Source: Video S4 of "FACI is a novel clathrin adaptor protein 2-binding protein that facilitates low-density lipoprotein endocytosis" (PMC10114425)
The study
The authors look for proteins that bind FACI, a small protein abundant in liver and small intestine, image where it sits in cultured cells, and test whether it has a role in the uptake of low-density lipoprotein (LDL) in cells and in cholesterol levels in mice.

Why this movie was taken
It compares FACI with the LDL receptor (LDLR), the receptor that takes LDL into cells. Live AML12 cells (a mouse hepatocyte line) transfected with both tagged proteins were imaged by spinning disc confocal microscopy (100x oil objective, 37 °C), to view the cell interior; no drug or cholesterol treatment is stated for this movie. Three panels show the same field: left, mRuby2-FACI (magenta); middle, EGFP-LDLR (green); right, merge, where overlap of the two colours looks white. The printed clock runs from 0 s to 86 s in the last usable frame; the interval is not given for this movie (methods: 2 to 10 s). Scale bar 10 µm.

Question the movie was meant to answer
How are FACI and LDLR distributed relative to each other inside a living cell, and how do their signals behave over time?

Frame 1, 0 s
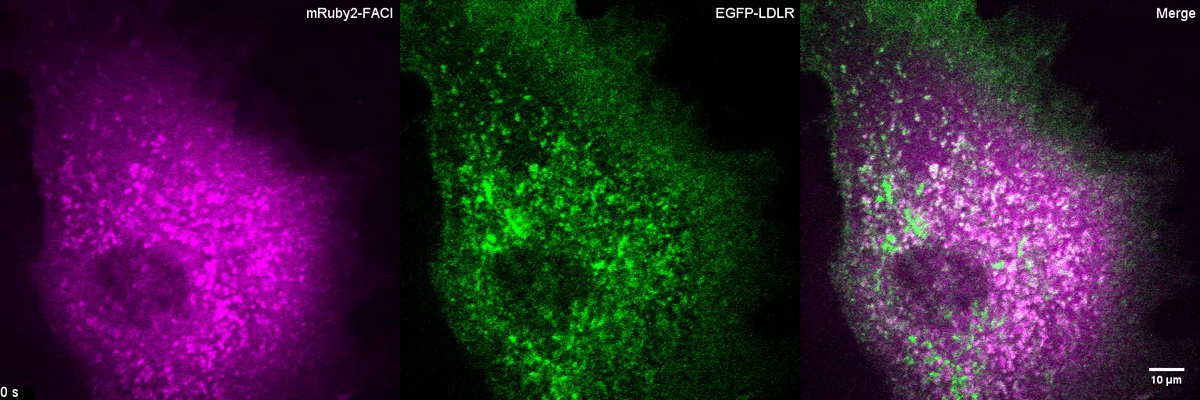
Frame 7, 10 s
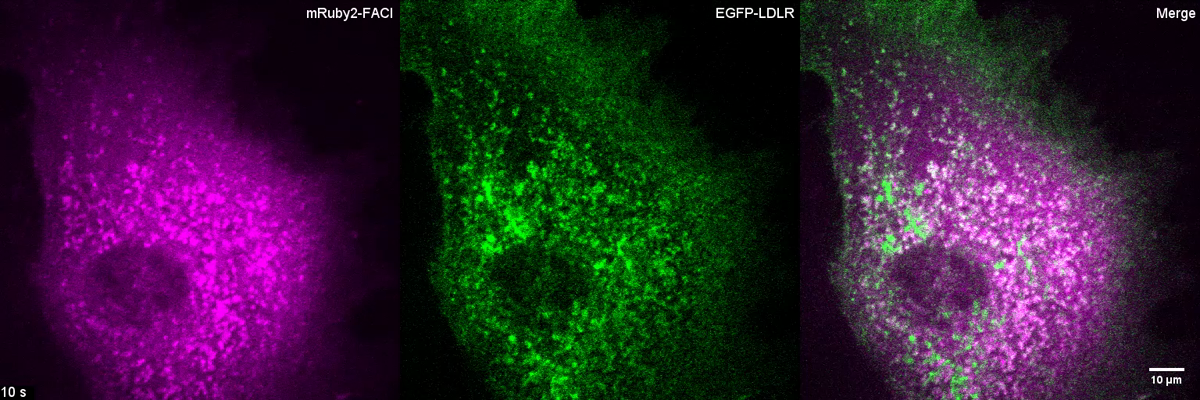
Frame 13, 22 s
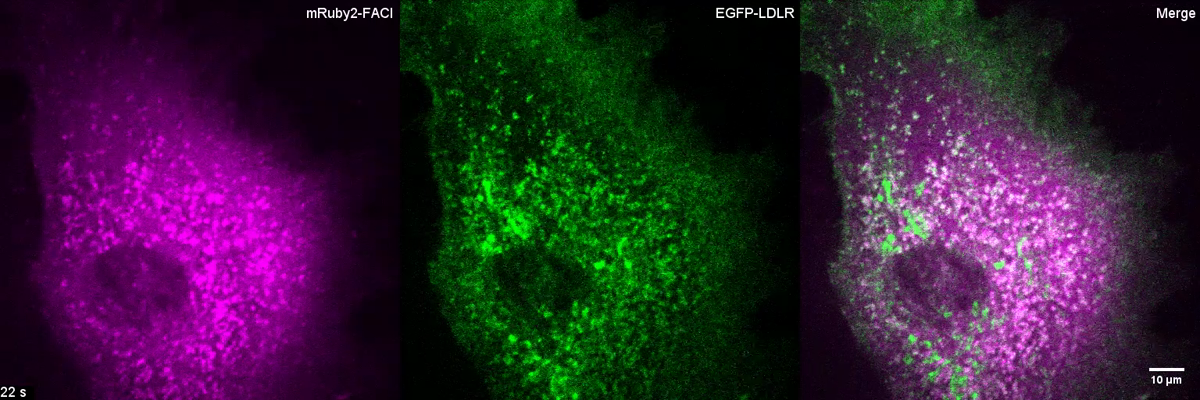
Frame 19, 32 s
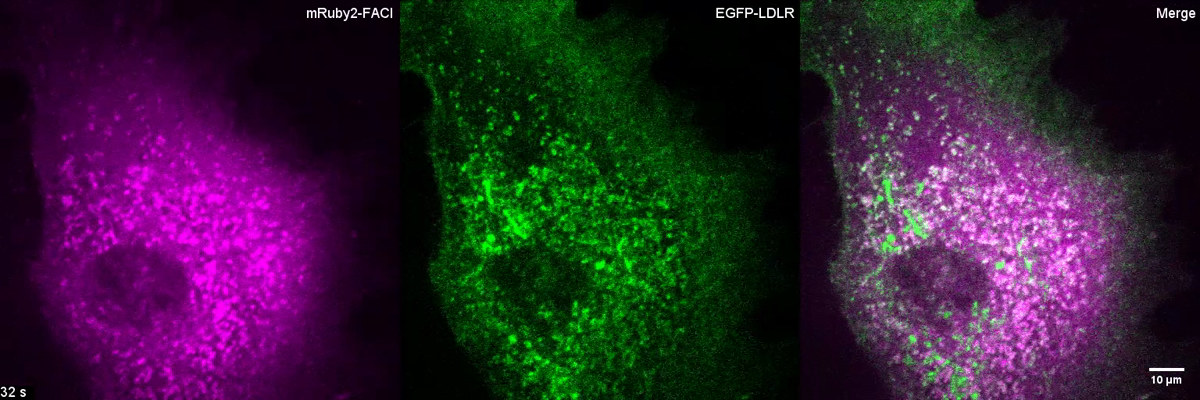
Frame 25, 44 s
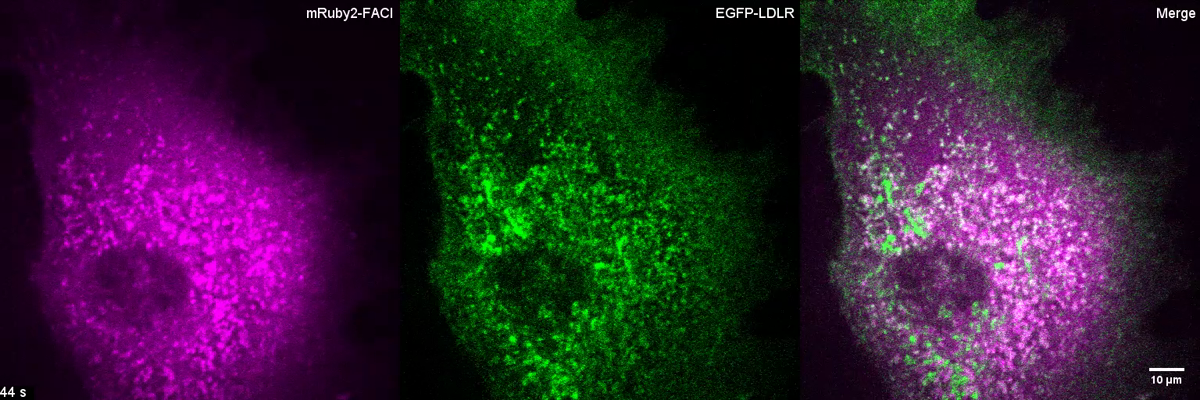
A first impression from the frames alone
The brightest LDLR membranes stay poor in FACI for the whole movie and lie at several sites around the nucleus. Seen: the strongest LDLR structures remain LDLR-dominant in the merge from 0 to 86 s, while nearby puncta carry both proteins. They occur on at least three sides of the nucleus. Known: LDLR passes through the Golgi and recycling membranes, and a compact Golgi usually lies on one side of the nucleus. Inference: FACI may recognise a membrane property, such as a lipid or coat, found on endosomes and missing from secretory or recycling membranes. The scatter suggests either a fragmented Golgi, perhaps from overexpression, or more than one kind of FACI-poor compartment.

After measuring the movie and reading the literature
Brightest LDL-receptor membranes show no FACI enrichment
In the one liver cell filmed, many smaller LDL-receptor spots are enriched in FACI, but 13 of the 14 brightest receptor structures around the nucleus show little or no FACI above the surrounding haze on average (11 of 14 in every frame over 86 s), possibly because they are Golgi holding newly made receptor, which was not tested.

Untested first: no Golgi, TGN or recycling marker was imaged, and there is one cell, so the identity of the structures and the reason FACI is low cannot be shown here.

What is seen. In this AML12 cell, LDL receptor lies on structures of two classes. Many small, moderately bright puncta are enriched in FACI. Of the 14 brightest persistent LDLR structures, 13 have a haze-subtracted FACI/LDLR ratio below 0.15 and none exceeds 0.4; in 11 of 14 this holds in all 44 distinct frames. They lie above and left of the nucleus (5 of 5 low), at its flank (3 of 3 on average, but only 1 of 3 in every frame) and below it (5 of 6). At a lower cut-off, 21 of 38 are low and 13 are FACI-rich, with both kinds side by side above the nucleus. Local FACI rises with LDLR and then reverses at the brightest pixels, and a pooled shifted-mask test agrees while detecting enrichment on ordinary puncta. Saturation, drift and channel offset do not explain it.

What speaks against a stronger claim. Taken one by one, only 1 of 14 structures has less FACI than nearby random positions, so the result is lack of enrichment, not exclusion. FACI-rich objects are all small, and the region below the nucleus is FACI-poor generally. In single frames, many spots just below the top brightness carry FACI. The reader's observation stands, narrowed to persistent structures in one cell.

Interpretation. The likeliest reading is ordinary: Golgi/TGN holding newly made, overexpressed LDLR, about 65% for the ribbons and less for the small lower structures. LDLR is processed in the Golgi, FACI is an endocytic protein with a PIP2-binding motif, and PI4P rather than PI(4,5)P2 is mainly Golgi. A Golgi spread round the nucleus is known in S/G2 RPE1 cells, so scatter does not prove fragmentation or a second compartment. The suggestion that FACI is missing from recycling membranes conflicts with its reported overlap with Rab11a. A lipid or coat rule remains inference.

Source and novelty. The paper states substantial colocalisation. Fig. 7A pictures the green ribbons but does not enlarge them. What is left as new is the count and the two-class split. The practical point is small: a single colocalisation value would mix two pools. Golgi and Rab11 markers, or timed release of LDLR, in several cells would decide it.

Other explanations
1. Golgi above, something else (ER exit sites, lysosomes, aggregates) below: about 20%. For: different shape and size, region-wide low FACI below the nucleus. Against: same near-zero ratio in 5 of 6. Untested.
2. A FACI-poor recycling compartment as the main explanation: about 10%. For: LDLR recycles. Against: the source reports FACI co-localising with the ERC marker Rab11a; a FACI-free subset is not excluded.
3. Processing artefact: about 3%. Against: unsaturated FACI, registered channels, deepest deficit with the mask within about 2 px of its true position, frame-difference noise correlation +0.011 and not negative (weakened by compression). Bleed-through would add, not remove, red.
4. FACI present but too dilute against strong LDLR: not excluded. The bound is a ratio <0.15 for 13 of 14, against median 0.67 in the 13 FACI-rich objects measured the same way. It is a limit on the ratio, not proof of absence.
5. Overexpression fragmenting the Golgi: a modifier, cannot tell; scatter alone does not require it.

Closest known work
Nearest: PMC10114425 (source, opened, passages and figures): same proteins and apparently same cell; states colocalisation, pictures the FACI-poor ribbons in Fig. 7A without describing them. Left as new: the count (13 of 14 structures) and the two-class split, in one cell.
PMC9305350 (opened, passages): LDLR overlap with TGN46, GM130, Rab11 and others in HuH7; TGN accumulation without RAB10; no FACI.
PMC11303217 (opened, passages): LDLR processing through the Golgi; no FACI.
PMC7688313 (opened, passages): LDLR-GFP on Rab11A vesicles in HepG2; no FACI.
PMC4900664 (opened, passages): live LDLR-EGFP with PCSK9 in HepG2; no FACI.
PMC7290758 (opened, passages): Golgi spread round the nucleus in S/G2, RPE1 cells.
PMC10216963 (opened, passages): PI4P and PI(4,5)P2 locations; not a test of FACI.
The original FACI paper (reference 22) was searched for and not found, so a Golgi test of FACI there cannot be ruled out.

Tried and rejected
Rejected as explanations: saturation, drift, channel offset, repeated frames, green-from-red subtraction.
Rejected as a claim: that every bright structure is depleted below its surroundings; only 1 of 14 passes the local null.
Rejected: uniform behaviour at the flank; 2 of 3 have weak FACI in some or most frames.
Not settled: size and site confounds. No structure changes class clearly: the lower object at y322 x193 rises from 0.22 to 0.32 but is 13 px, too small to call.
The figure 0.55 for typical spots used a different ring from the structure ratios; the same-method figure is 0.67.
No second cell with LDLR was available.

